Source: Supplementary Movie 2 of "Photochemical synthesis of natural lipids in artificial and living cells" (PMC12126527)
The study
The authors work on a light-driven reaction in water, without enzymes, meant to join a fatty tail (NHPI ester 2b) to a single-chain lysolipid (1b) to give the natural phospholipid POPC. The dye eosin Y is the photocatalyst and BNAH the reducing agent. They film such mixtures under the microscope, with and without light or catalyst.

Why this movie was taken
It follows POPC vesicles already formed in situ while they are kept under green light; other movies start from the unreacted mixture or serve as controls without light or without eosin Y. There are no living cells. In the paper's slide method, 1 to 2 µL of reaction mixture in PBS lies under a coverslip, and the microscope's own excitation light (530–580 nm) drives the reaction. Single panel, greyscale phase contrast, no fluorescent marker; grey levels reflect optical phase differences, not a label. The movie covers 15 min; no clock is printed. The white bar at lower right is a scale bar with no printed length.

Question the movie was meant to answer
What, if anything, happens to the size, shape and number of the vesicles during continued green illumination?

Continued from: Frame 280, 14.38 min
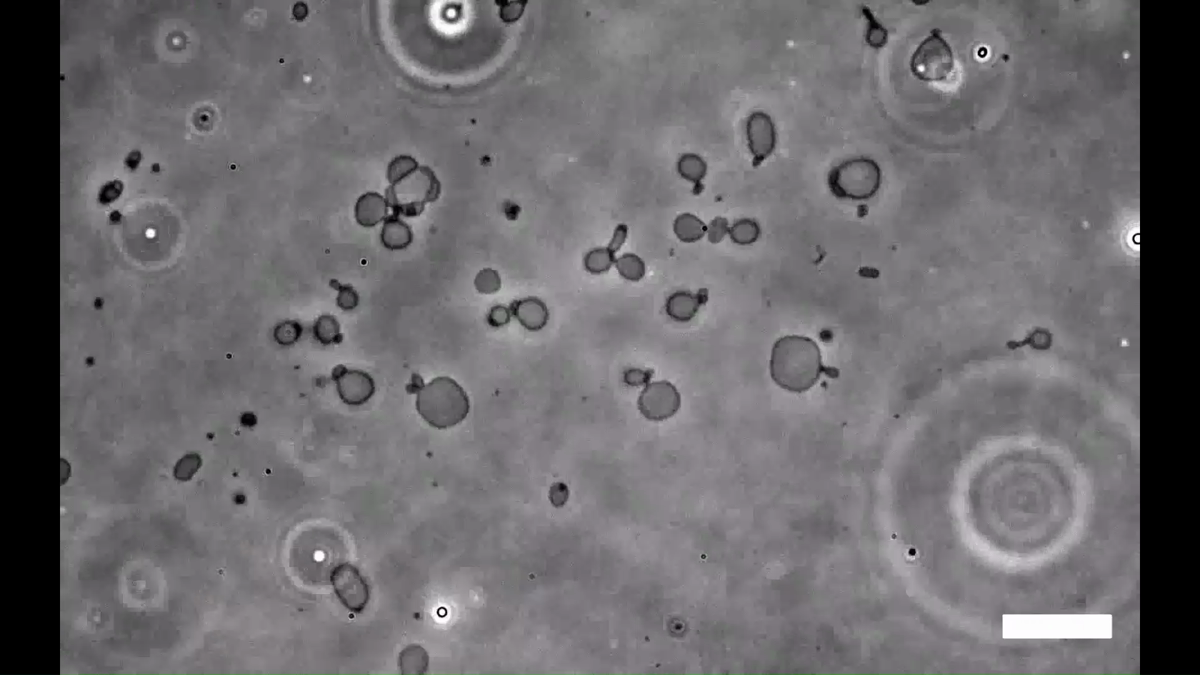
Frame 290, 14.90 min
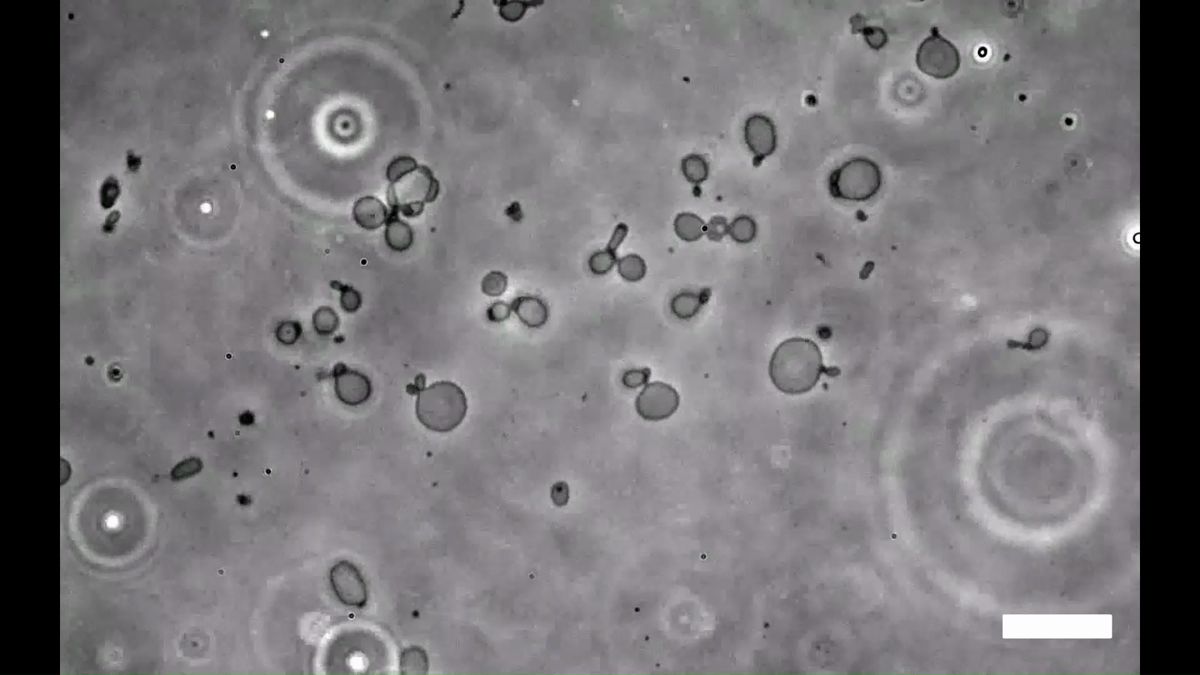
The vesicles end this half minute intact and about the same size, still reshaping membrane they already have. The large right-hand vesicle goes from slightly squared to rounder over the interval while keeping its buds. The stalked one near the upper edge emerges as its droplet moves off, then rounds up with a shorter taper and no gain in size. This supports simple overlap rather than droplet fusion or lipid delivery.

The left-group vesicle also rounds up; its mobile bud is out of view, and the small dark body below it is the one that has lain there throughout. The separated small vesicle's bud now looks like a dot barely touching it, perhaps on a neck too thin to resolve. Its former partners stay joined through the small pale-centred body.

Set against the start, many vesicles are clearly larger: the two-lobed one left of centre is more than twice as wide, and the large one right of centre and the pear about 1.7 times. Nearly 15 minutes of green light has therefore brought sustained but slowing growth, without repeated division. New POPC is the likely source of the added membrane.

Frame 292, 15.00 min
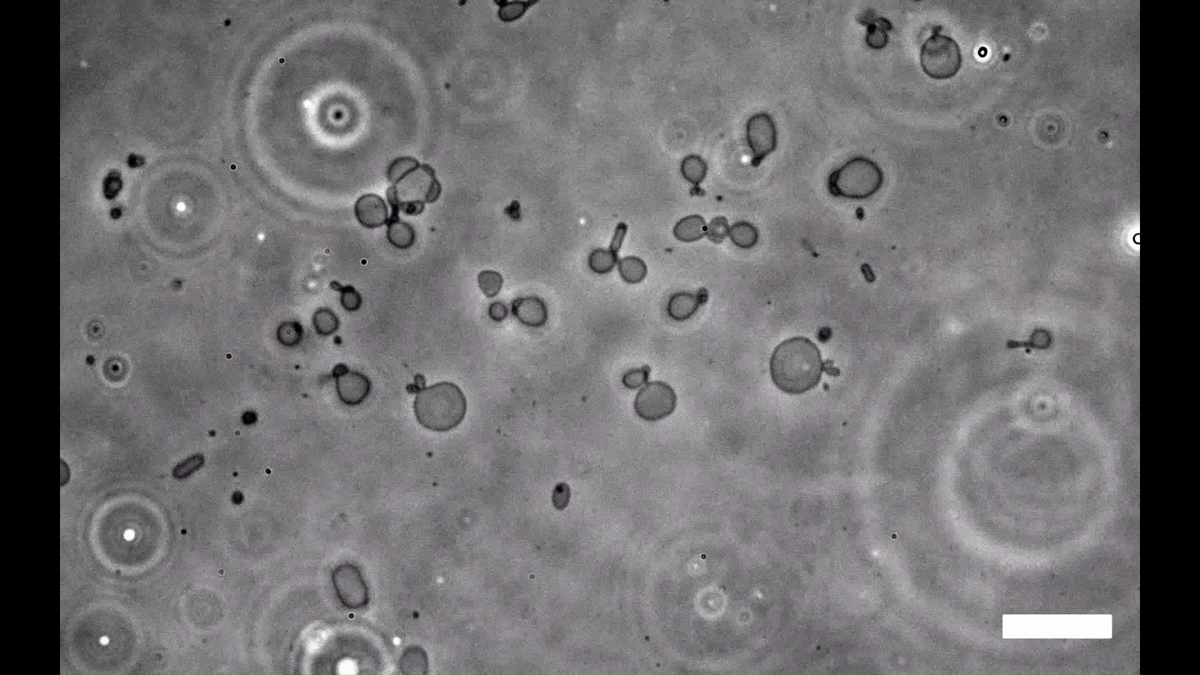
The membranes are still slack and fluid in these last six seconds, too short a span to resolve growth or division. The small unbudded vesicle near the centre goes from round to three-sided, and the left partner of the bridged pair stretches into an oval while staying joined through its small lobed link. The largest right-hand vesicle squares off and is round again by 15.00 min at the same diameter. Reversible shapes like these fit thermal bending of spare bilayer area and do not require new POPC. The lower-left elongated vesicle shortens to a rounder view and lengthens again, as tumbling predicts.

The separated small vesicle stays apart, with its bud just below it. A passing droplet probably causes the pale patch over the stalked vesicle near the upper edge, so this is not evidence of lumen loss.

The movie therefore ends with intact, deformable vesicles, many of them much larger than at the start and still carrying their buds. Growth slowed over the last few minutes, perhaps because precursors ran low, but the movie cannot tell whether POPC synthesis has stopped.

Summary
POPC built from lysolipid and a light-activated fatty ester forms closed bilayers. Added lipid can enlarge their area, water must enter for volume to rise, and spare area appears as tubes, buds or floppy outlines. Over 15 min of green light many vesicles grow. The budded vesicle left of and below centre widens about 2.3-fold, and the large budded one right of centre and the pear at upper right about 1.7-fold (the first frames are slightly blurred). The dark-rimmed vesicle widens about 1.4-fold and the lowest one by nearly a fifth, while the central one stays within a few percent but turns a dark spot on its rim into a bud with its own lumen. Growth is fastest before 4.74 min and slower after 10.41 min; a sudden step at 3.14 min coincides with refocusing or a pause in recording, so its rate is uncertain. Small buds remain on the growing bodies, so absorbing visible buds cannot account for this much area. A free tubule became a round body between 2.63 and 2.68 min. Rapid shape fluctuations are largely reversible and need no new lipid, but the underlying growth does.

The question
The movie answers partly. Size is clear: many vesicles grow while a few neighbours do not, as the same bodies show at 0.00, 4.74, 10.41 and 15.00 min. Shape also changes: some tubes and lobes round up, especially before 4.74 min, while other buds and tubes persist. Number is unresolved. One small vesicle leaves a linked pair between 7.63 and 7.94 min, but it had already stood clear of them until 4.74 min, so this is probably release of a contact, not fission; small bodies entering focus also prevent a reliable count. Division is not shown. New POPC is a likely source of membrane, but lysolipid uptake, unseen aggregates or opening of stacked bilayers could contribute. The paper's own no-light movie supports light dependence: there a large vesicle widens only about 3% over 20 min and a small one not measurably, whereas in the companion lit movie a vesicle widens about 27% in 12 min. The no-eosin movie starts from unreacted mixture, so it does not test growth of existing vesicles.

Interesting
1. Growth is uneven in one illuminated mixture. In the pair below the former tubule, the right vesicle widens by about a quarter while its left partner stays nearly the same, and the former tubule itself does not grow. Lipid may be unevenly supplied or pass between connected membranes. I am confident of uneven growth, but not of transfer. Labelled lipid, photobleaching and outline tracking would test this.

2. The left budded vesicle's diameter gain implies roughly a tenfold volume increase if it is near spherical, yet its lumen stays grey. Water must have entered, perhaps with solutes. Entry is fairly certain; solute leakage is a guess, since in other POPC vesicles added lysolipid stayed in the outer leaflet and caused budding without leakage [PMC10598287]. That outward asymmetry might help explain the persistent buds here. Encapsulated and external dyes of different sizes, with osmolarity varied, would test it.

3. The tubule rounds up within about three seconds and its round body then keeps the same size for 12 min, so rounding and growth are probably separate processes. Its outline area is equal before and after; if the body is a sphere, its membrane area is up to about a fifth larger, within outline error, and its volume about doubles, favouring fast water entry. A flattened disc is also possible, because it later turns three-sided. My confidence is moderate. Three-dimensional membrane imaging with light switched on and off could separate area from volume changes.

